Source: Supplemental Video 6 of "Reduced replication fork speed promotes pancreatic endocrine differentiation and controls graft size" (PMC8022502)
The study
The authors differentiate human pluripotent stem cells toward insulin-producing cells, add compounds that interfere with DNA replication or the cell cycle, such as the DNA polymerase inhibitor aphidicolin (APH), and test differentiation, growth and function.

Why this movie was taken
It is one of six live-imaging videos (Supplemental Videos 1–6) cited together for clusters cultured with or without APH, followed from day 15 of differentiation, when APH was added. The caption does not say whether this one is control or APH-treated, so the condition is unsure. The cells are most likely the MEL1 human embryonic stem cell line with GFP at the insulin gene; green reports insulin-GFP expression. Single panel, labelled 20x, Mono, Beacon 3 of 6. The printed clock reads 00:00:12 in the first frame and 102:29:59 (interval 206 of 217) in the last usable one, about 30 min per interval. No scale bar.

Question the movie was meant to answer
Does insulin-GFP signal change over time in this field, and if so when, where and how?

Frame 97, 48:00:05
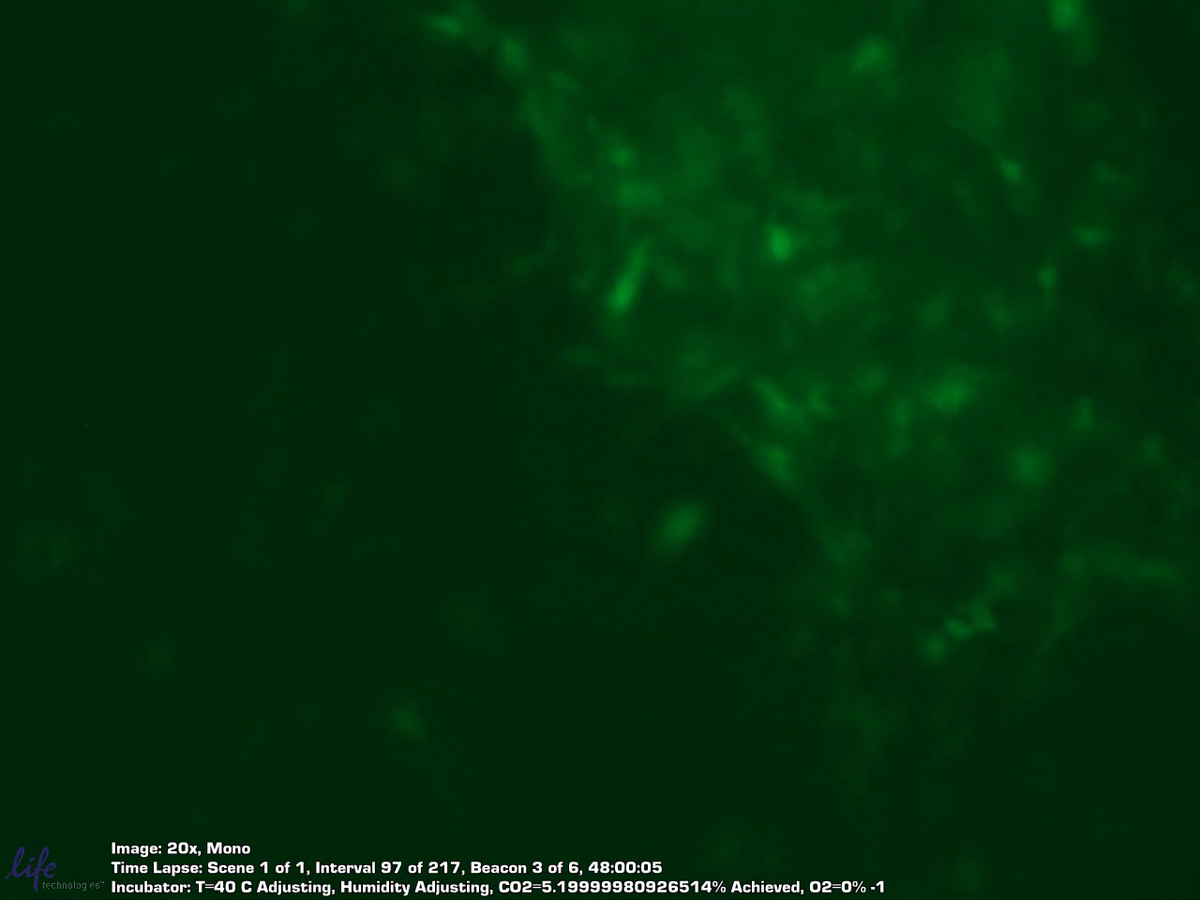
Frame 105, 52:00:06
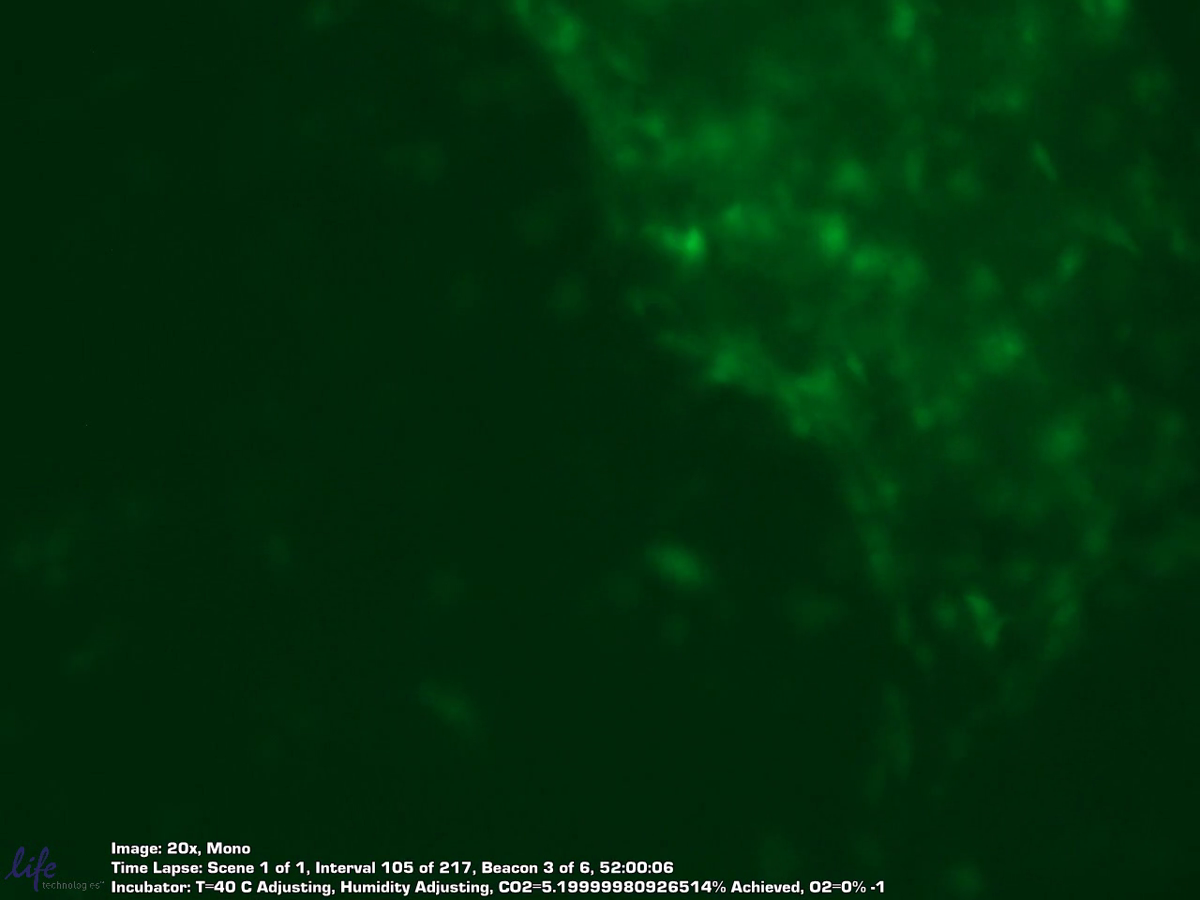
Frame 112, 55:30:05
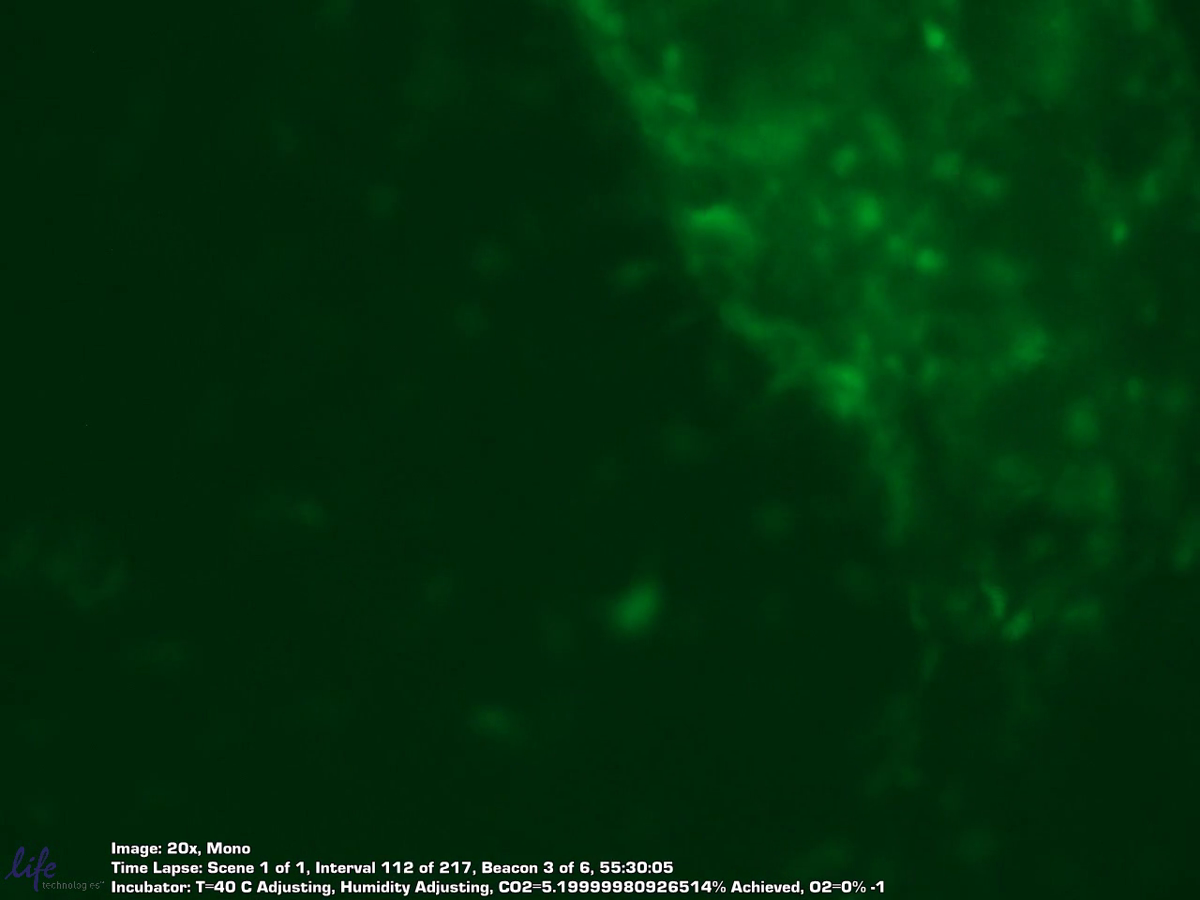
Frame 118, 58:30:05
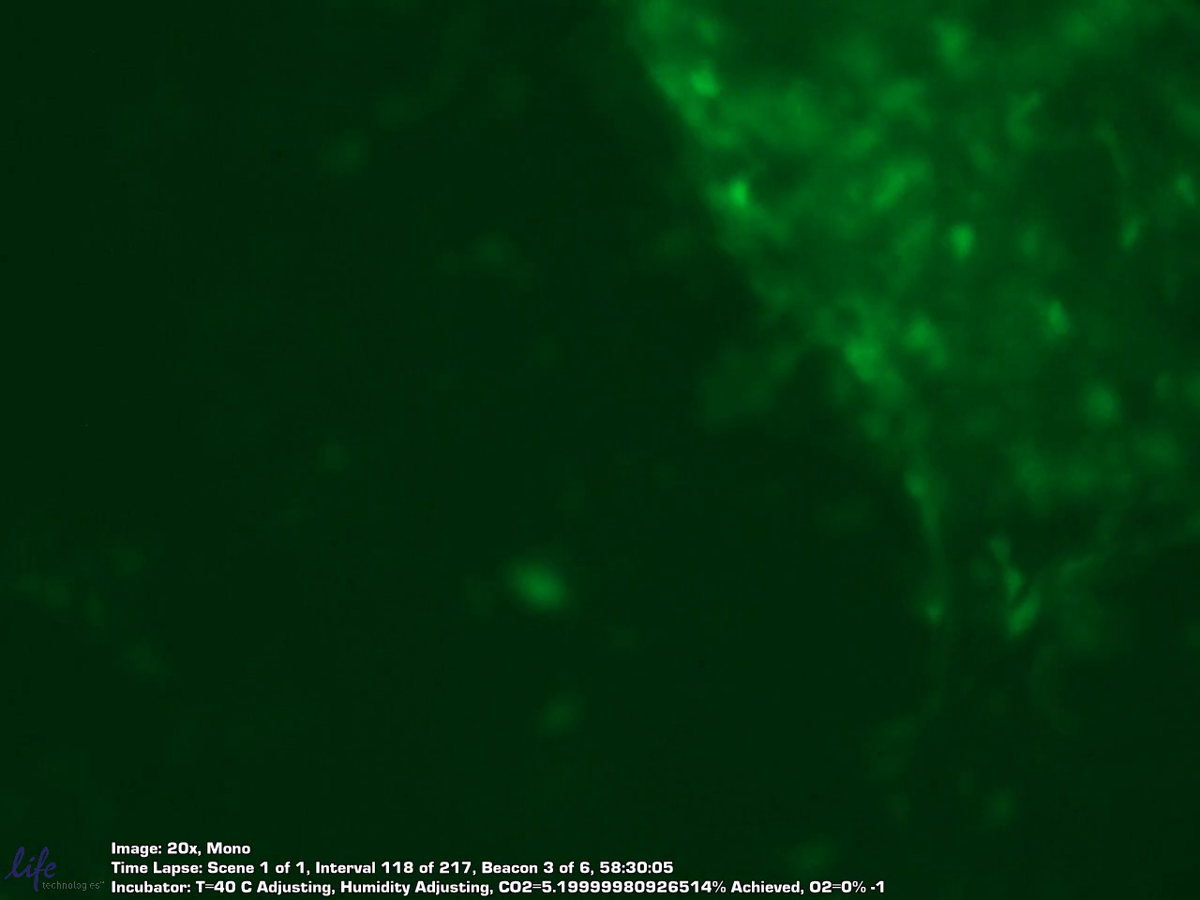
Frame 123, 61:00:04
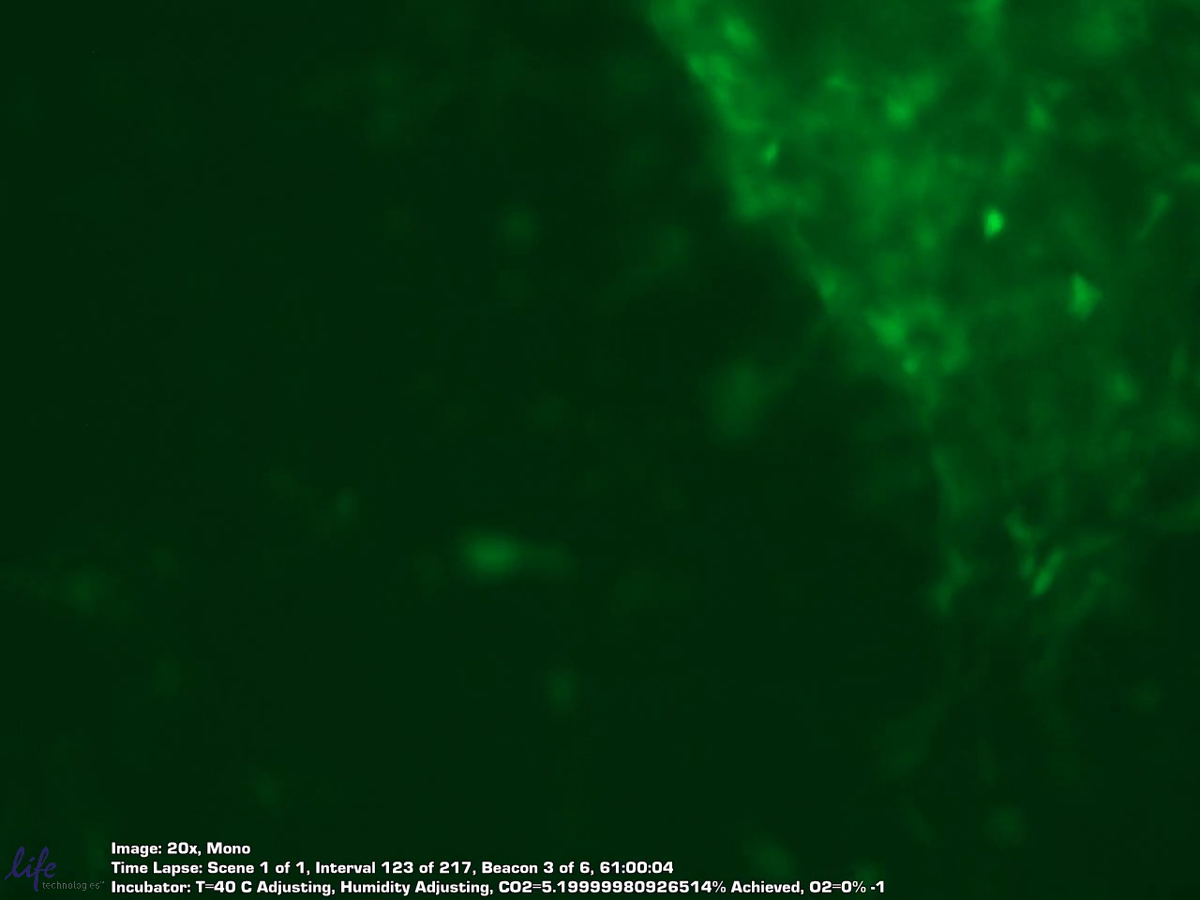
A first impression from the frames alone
The cluster retracts unevenly over about 30 h: the lower cells lag, then shorten faster after their trailing strand fades. Frames show the margin moving inward from about 40 to 70 h, while isolated bodies outside stay put or move other ways, so stage drift cannot explain it. The upper border leads at first. The lower tip stays linked to a thin beaded strand, then moves fastest at about 67 to 70 h as the strand fades. Inference: contractile tissue is pulling on patchy adhesions that release in stages, so an attached sheet may be turning into a compact, islet-like mass. The background mentions reporter and drug but no such morphogenesis. Dewetting from a failing coating, or contraction caused by stress, are alternatives.

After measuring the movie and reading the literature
Plated cell clusters pull back into mounds
In four of six films, clusters of future insulin cells that had spread on a gel pulled back over about 30 hours; in this film one trailing corner lagged and then sped up about threefold as its trailing strand was lost, at the same hour that all six cultures changed together.

What could not be tested comes first: there is no brightfield, actin or adhesion marker, no cut strand and no condition label, so the cause of the motion is open.

Clusters of pancreatic progenitors, plated on Geltrex and filmed from day 15 as insulin-GFP comes on, spread and then pull back in four of six movies, judged by area. In Video 6 the labelled footprint shrinks by 60% between frames 80 and 141 although cells brighten. Spots inside the tissue move inward too, and a block-matching fit that recovers a known 6% shrink finds net convergence in all 13 windows to frame 139, some of them near zero. In Videos 2 and 3 the same fit is mostly positive or mixed, so retraction is not a rule for all six. Few outside objects could be tracked, so slight drift may add to the motion.

The retraction is uneven, but the upper border does not lead: upper, middle and lower-middle margins start together and move 332, 416 and 284 px over 29 h. The lower tip does lag. Its one trackable cell moves 3.5 px/h at frames 97-112, 8 until 122, then 22 px/h, and nearly stops after 141. The strand is continuous at frame 123 and lost by 125-126. The cell thus speeds up at about 61 h; only the tip's outline is fastest later, at frames 131-141.

This looks like release of a tether. The rest of the cluster hardly changed speed at that moment, which favours a local event. But it happened once, and at frames 122-130 the background rises in all six wells, with negative fits in all six at frame 123. Cells later round up and GFP falls in every movie from frames 141-157. The overlay prints T=40 C where Methods give 37 C, perhaps only a setpoint, and filming outlasts the stated three days. The strand may therefore be a casualty and not a brake. The early retraction, from frame 83-90, precedes that event. Video 1 has a similar corner by eye, but its speed was not measured.

The paper uses these videos only for timing and brightness of insulin-GFP. Contraction of adherent pancreatic progenitors into mounds, blocked by ROCK inhibitor, is published (PMC6985188), and dewetting of aggregates is known (PMC11285874). The medium for these days lists a ROCK inhibitor, so waning drug is a further untested trigger. I judge this a new example of a known behaviour with one confounded detail.

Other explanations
1. Plate-wide stress or adhesion loss (about 40% for the late tip speed-up, about 20% for the whole retraction). For: simultaneous step in 6 of 6, then rounding and signal collapse from frames 141-157; filming exceeds the stated 3 days; overlay reads T=40 C against 37 C in Methods, possibly only a heater setpoint. Against: retraction begins by frame 83-90, over 30 frames earlier; contraction in this movie is strongest at frame 135, not at the step; Video 3 is +2.9%/h at frame 127; the speed-up is confined to the tip. 
2. Waning Y-27632, a ROCK inhibitor in the day 13-20 medium, restoring contractility (about 20%). Use in the filmed wells and refreshment are not stated; untested. 
3. Failing Geltrex coat, passive dewetting (about 15%). Irregular release fits; no substrate marks. 
4. Only the GFP pattern moves (about 5%). Tissue spots move inward; GFP-negative cells cannot be seen. 
5. Stage or focus drift as the whole cause (about 3%). Convergent field, flat focus. 
6. APH effect: untestable; movies are not labelled by condition.
Percentages for 1-3 overlap, as these causes can act together.

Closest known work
Nearest, opened: PMC6985188. Human iPSC-derived pancreatic cells cluster spontaneously in adherent culture; in microwells actin goes from uniform to peripheral to central over 72 h; authors propose purse-string contraction, and ROCK inhibitor prevents clustering. Same: adherent pancreatic tissue drawing into a mound over days. Left as new: live view at the insulin-onset stage, and one corner that lags and then speeds up. The authors call for time-lapse with reporter lines. 
PMC11285874 (opened): adherent aggregates retract at an adhesive limit and flow inward; dewetting attributed to E-cadherin stresses, citing Perez-Gonzalez 2019 and Douezan 2012 (neither opened). Same kind of behaviour, other cells. 
PMC5550204 (opened): ROCK/myosin inhibition promotes pancreatic endoderm; no retraction in passages read. 
PMC13163220 (opened): endocrine progenitors self-aggregate in suspension after dissociation; not sheet retraction. 
PMC10482429 (abstract opening only): matrix signalling and cell-cell adhesion regulate islet aggregation; integrin beta1 loss promotes cell-cell adhesion and larger islets.

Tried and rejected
Fixed-brightness threshold: margin jumped by hundreds of px as outside cells merged. Long tracking of 57 spots over 35 frames: most failed the return test, so 6-10 frame tracks were used. Dense optical flow returned nothing; replaced by block matching with a positive control. The 60% threshold fails on the dim lower segment and at early frames. Area in Videos 2 and 3 is unreliable. Single-window contraction rates scatter by several %/h: Videos 1, 4 and 5, which shrink by area, also give isolated positive windows (+0.5, +1.3, +1.5%/h up to frame 139), and all of these turn positive in some window after frame 139; Videos 2 and 3 are mostly positive or mixed. 'Upper border leads' rejected.

